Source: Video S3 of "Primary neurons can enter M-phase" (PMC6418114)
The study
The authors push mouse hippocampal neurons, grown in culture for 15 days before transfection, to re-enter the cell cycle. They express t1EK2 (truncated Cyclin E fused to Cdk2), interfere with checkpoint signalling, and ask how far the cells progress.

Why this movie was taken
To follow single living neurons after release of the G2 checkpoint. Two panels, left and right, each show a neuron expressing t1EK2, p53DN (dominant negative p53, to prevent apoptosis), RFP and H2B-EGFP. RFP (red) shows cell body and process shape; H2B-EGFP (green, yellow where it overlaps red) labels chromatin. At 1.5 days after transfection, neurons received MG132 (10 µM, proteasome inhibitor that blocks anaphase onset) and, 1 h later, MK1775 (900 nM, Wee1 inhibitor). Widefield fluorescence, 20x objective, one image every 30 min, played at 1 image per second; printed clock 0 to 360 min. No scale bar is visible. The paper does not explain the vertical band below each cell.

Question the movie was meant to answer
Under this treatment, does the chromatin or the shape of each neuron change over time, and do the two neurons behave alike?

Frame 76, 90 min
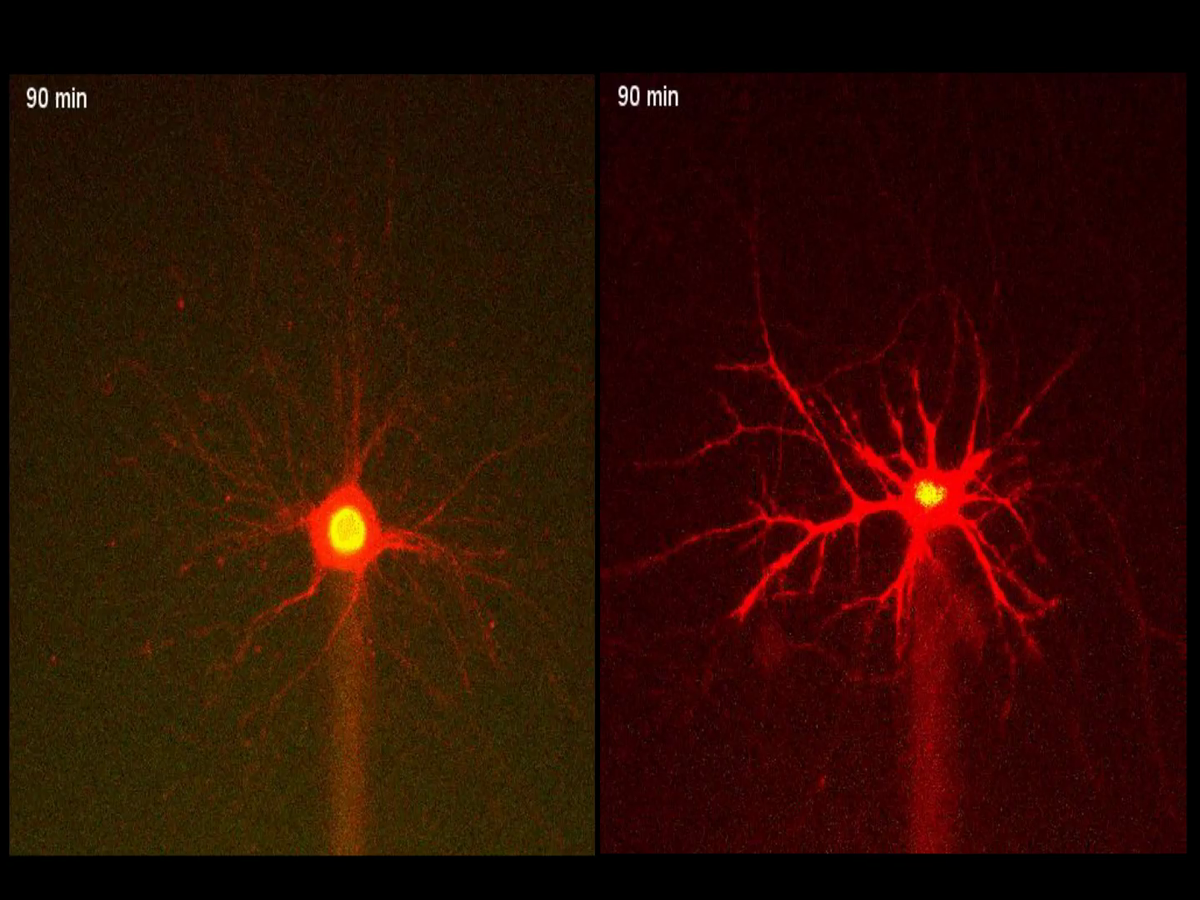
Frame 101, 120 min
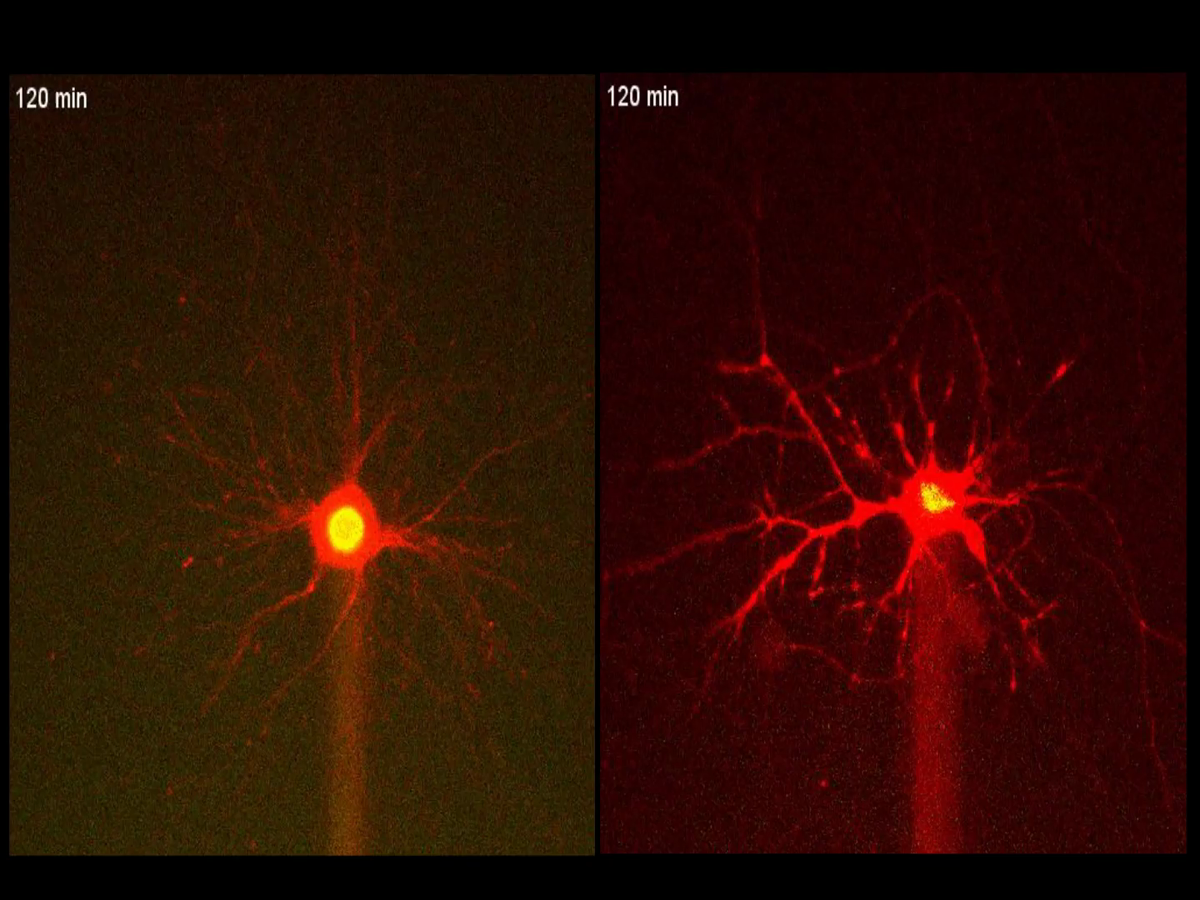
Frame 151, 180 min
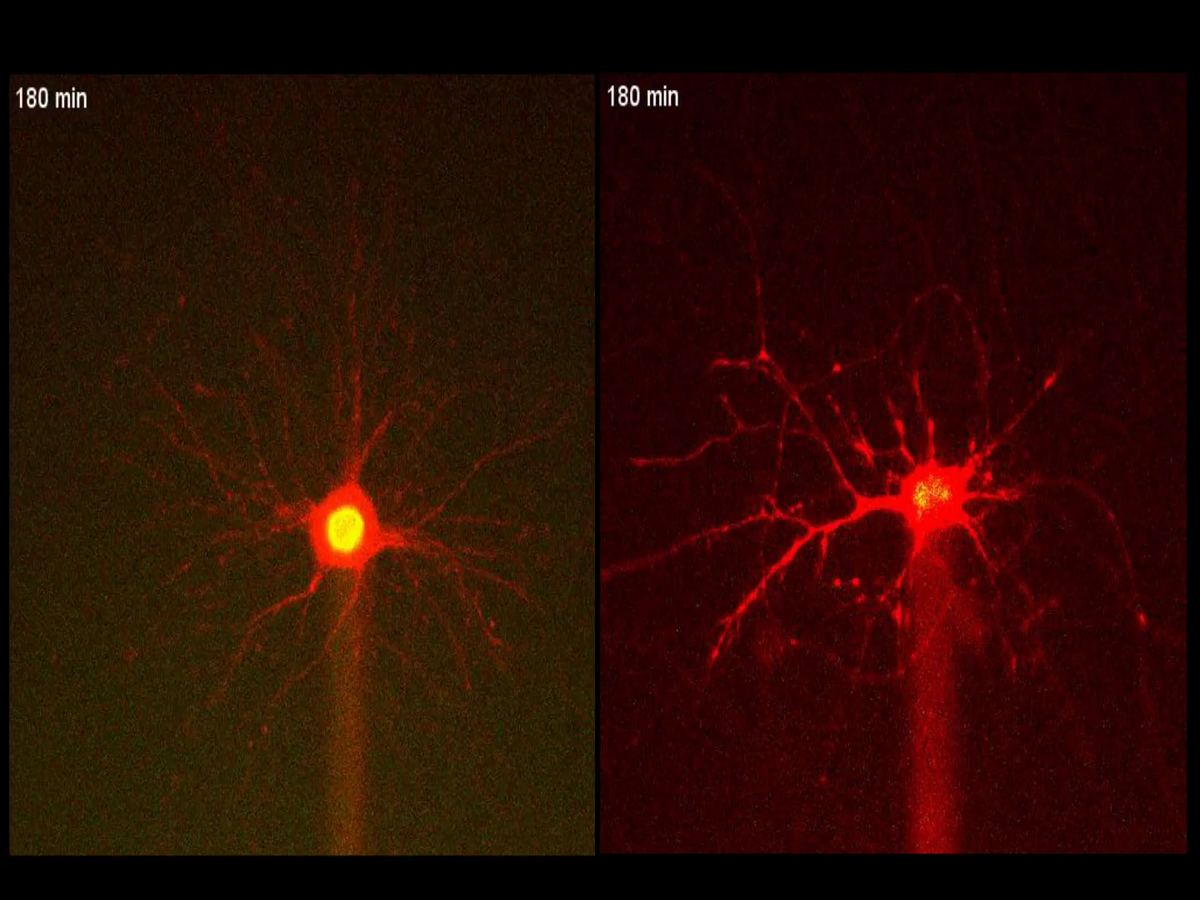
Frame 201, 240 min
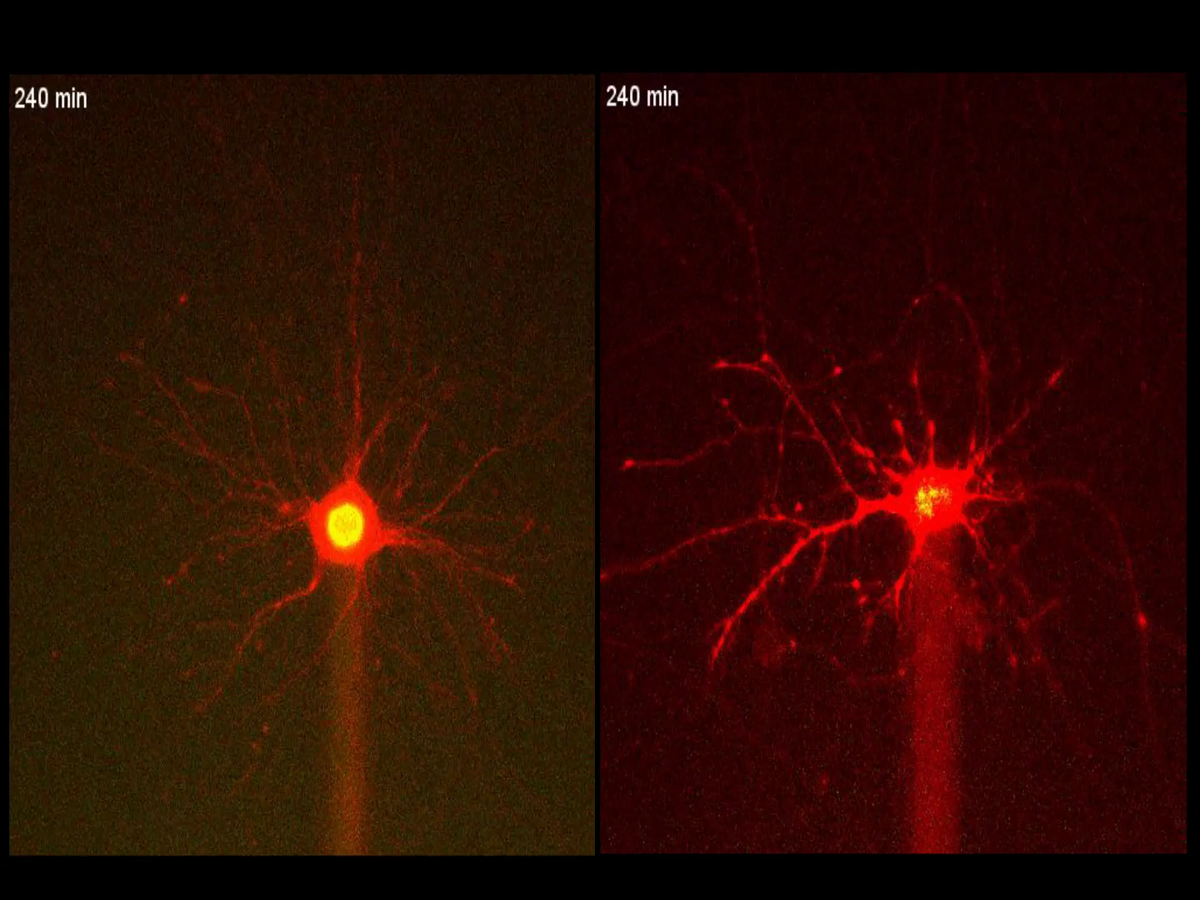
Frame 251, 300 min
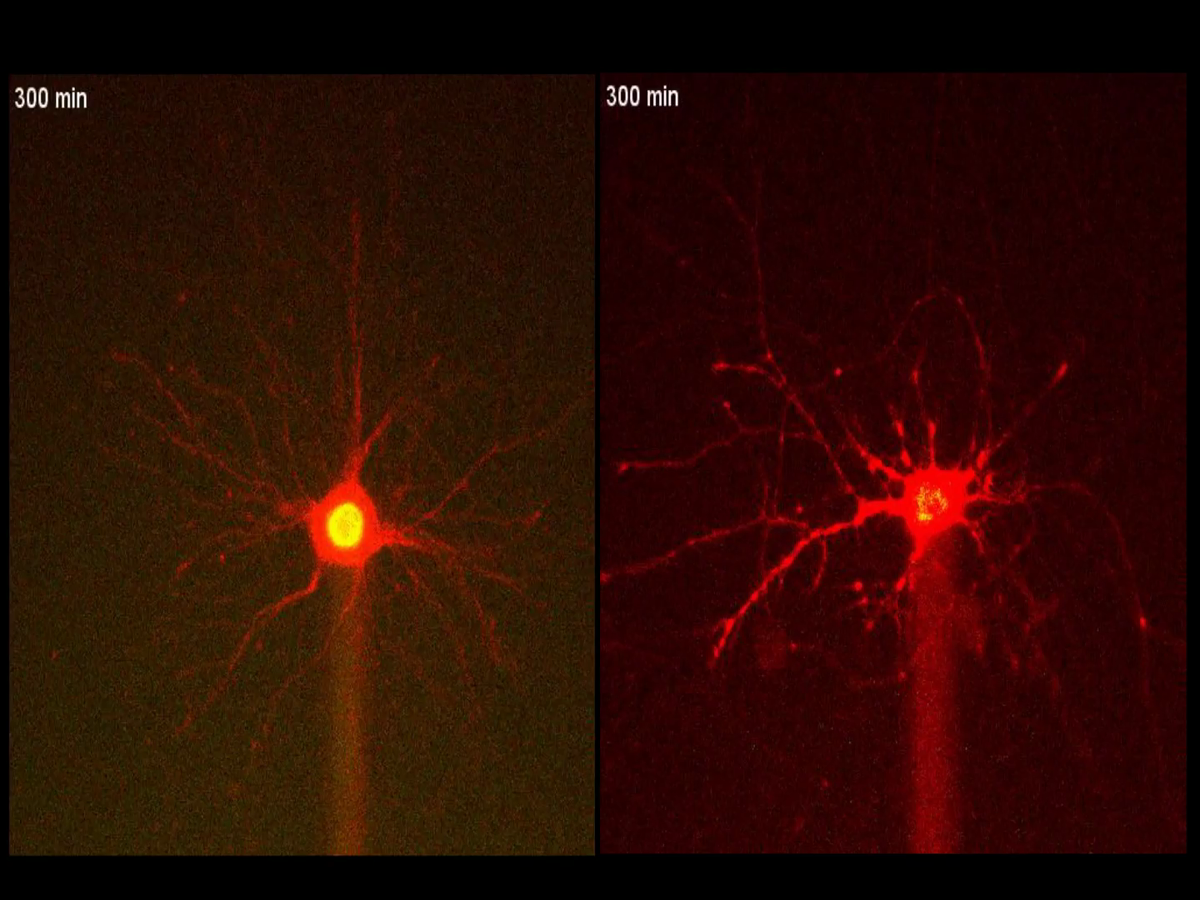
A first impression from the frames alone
Dendrites of one neuron fail selectively: many bead or empty while one thick main dendrite stays continuous. Seen: one slender dendrite above the soma beads at 90 min, and many others above and below are beaded by 120 min. A once thick lower dendrite is a faint thread by 180 min, yet the large dendrite on the other side stays filled and continuous to 360 min. Because a thick dendrite also failed, calibre alone does not explain the pattern. Inference: the dendrites may differ in stable microtubules, MAP content, organelle supply or substrate adhesion, so a cell-wide mitotic signal is read differently by each branch. Excitotoxic or drug injury can also bead dendrites patchily.

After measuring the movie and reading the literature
Dividing neuron drains its dendrites unevenly
In one cultured neuron forced into mitosis, most dendrites thin, bead and empty within about two hours while the biggest one keeps most of its fill; in two companion movies the thickest process itself drains near the cell body and later fills again, so being spared is not a rule.

What the movie cannot show comes first: no measurement here identifies why one dendrite is spared. Size, the simplest reason, failed its cleaner tests, and branch-specific microtubules, MAPs or adhesion cannot be tested.

What is seen. In one neuron entering mitosis, nine of nine traced dendrites lose signal over six hours, keeping between 30% and 84%. The main left trunk keeps 84% and never shows a dark gap; slender dendrites above the soma become beaded and gapped. A once thick lower-right dendrite is filled at 90 min, a thread with a swollen base at 120 min, and a trace later. Chromatin condenses between 60 and 90 min, and the interphase neighbour shows no loss; tips above the soma shorten a little earlier. Drift and gross focus do not explain this. The trunk is 44% clipped at the start and one of its branches lost half, so the pattern is graded.

Does it repeat? Dendrites empty or thin with condensation in 4 of 5 other movies, two by measurement and two by eye. One thick dendrite stays filled throughout in 0 of those 4. In S6 the thick trunk falls from 104 to about 16 and partly recovers before a display change. In S9 the proximal process falls from 162 to about 40 while its distal part stays, and looks continuous after division. S4 beads without condensation as the cell dies, so beading alone is not a sign of mitosis.

Why uneven? Width predicts retention over all segments (rho 0.39), but not in unclipped ones (0.12, p=0.53) or across branches (0.33, p=0.39). Segments matched to the trunk for starting signal retain 0.18-0.79 against 0.72-1.11 (p=0.07, segments not independent). This leans toward the first reader's remark that size is not sufficient, without proving it.

The best reading is mitotic withdrawal of cytoplasm, leaving thin beaded tubes. The source reports the loss itself and suggests thinning or retraction; its Fig. 4f shows uneven survival without comment. Mitotic radial glia do nearly the same with their single basal fibre (PMC5290330), and excitotoxic beading also spares a main dendrite (PMC12502544). What is left as new is uneven draining among branches of one neuron, from one cell. Unclipped imaging of a membrane and a cytosolic marker in many cells, through mitotic exit, would decide.

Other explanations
Rivals for the cause. (a) Drug, excitotoxic or early-death injury, about 15%: S4 beads without condensation; S5 ends in fragments; excitotoxic beading also leaves the principal apical dendrite unbeaded (PMC12502544); tips shorten before visible condensation. Against: 1 of 1 neighbour under the same drugs does not bead; soma and long processes persist to 360 min; S6 and S9 look refilled. (b) Focus, bleaching or display, about 5%: neighbours do not fade, but clipping exaggerates the trunk's constancy.
Rivals for the selectivity, none tested. Size: weak, see above. Branch identity (the first reader's view): segments matched to the trunk for starting mass retain 0.18-0.79 (n=5: 0.66, 0.29, 0.18, 0.79, 0.74) against 0.72-1.11 in the trunk (n=7), p=0.07 with non-independent segments. This is suggestive that size is not sufficient, not proof, and three of five matched segments (0.66, 0.74, 0.79) fall near or inside the trunk range. Chance or anatomy such as branching load: not testable with one cell.

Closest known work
PMC6418114 (source, opened): dendritic RFP loss with M-phase entry; not the branch differences.
PMC5290330 (opened), the nearest: human radial glia in mitosis thin the basal fibre to a nearly invisible thread with varicosities 'as cytoplasmic contents stream to the soma', without shortening, and re-expand it after cytokinesis. Same: thin beaded process in mitosis, then refilling. Differs: progenitor with one fibre. Left as new: uneven draining among many dendrites of one neuron, n=1.
PMC12502544 (opened): excitotoxic beading of basal and oblique dendrites with the proximal principal apical dendrite unbeaded. Same: main dendrite spared. Differs: injury, no mitosis.
PMC3510051 (opened): fly photoreceptors forced into mitosis, axonal defects; no matching dendritic change in passages read.
PMC9856751 (abstract only): dendrite severing in development.

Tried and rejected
Calibre as the cause: dropped after the unclipped and branch-level tests. Distance from the soma: no relation (rho 0.02). S5 sector measurement: rejected, the automatic soma position jumps at frames 135 and 210, so S5 is by eye. S9 values from frame 849 on: rejected, the detector moved to one daughter cell; refilling there rests on the images. S6 from frame 35: rejected, trunk, axon and noise rise together, a display rescale. Sector ridge totals in the right panel: the right sector starts at 1 and falls to 0.66 with much scatter, and the frame-0 background is higher. Soma area by threshold (731-2040 px): unstable.

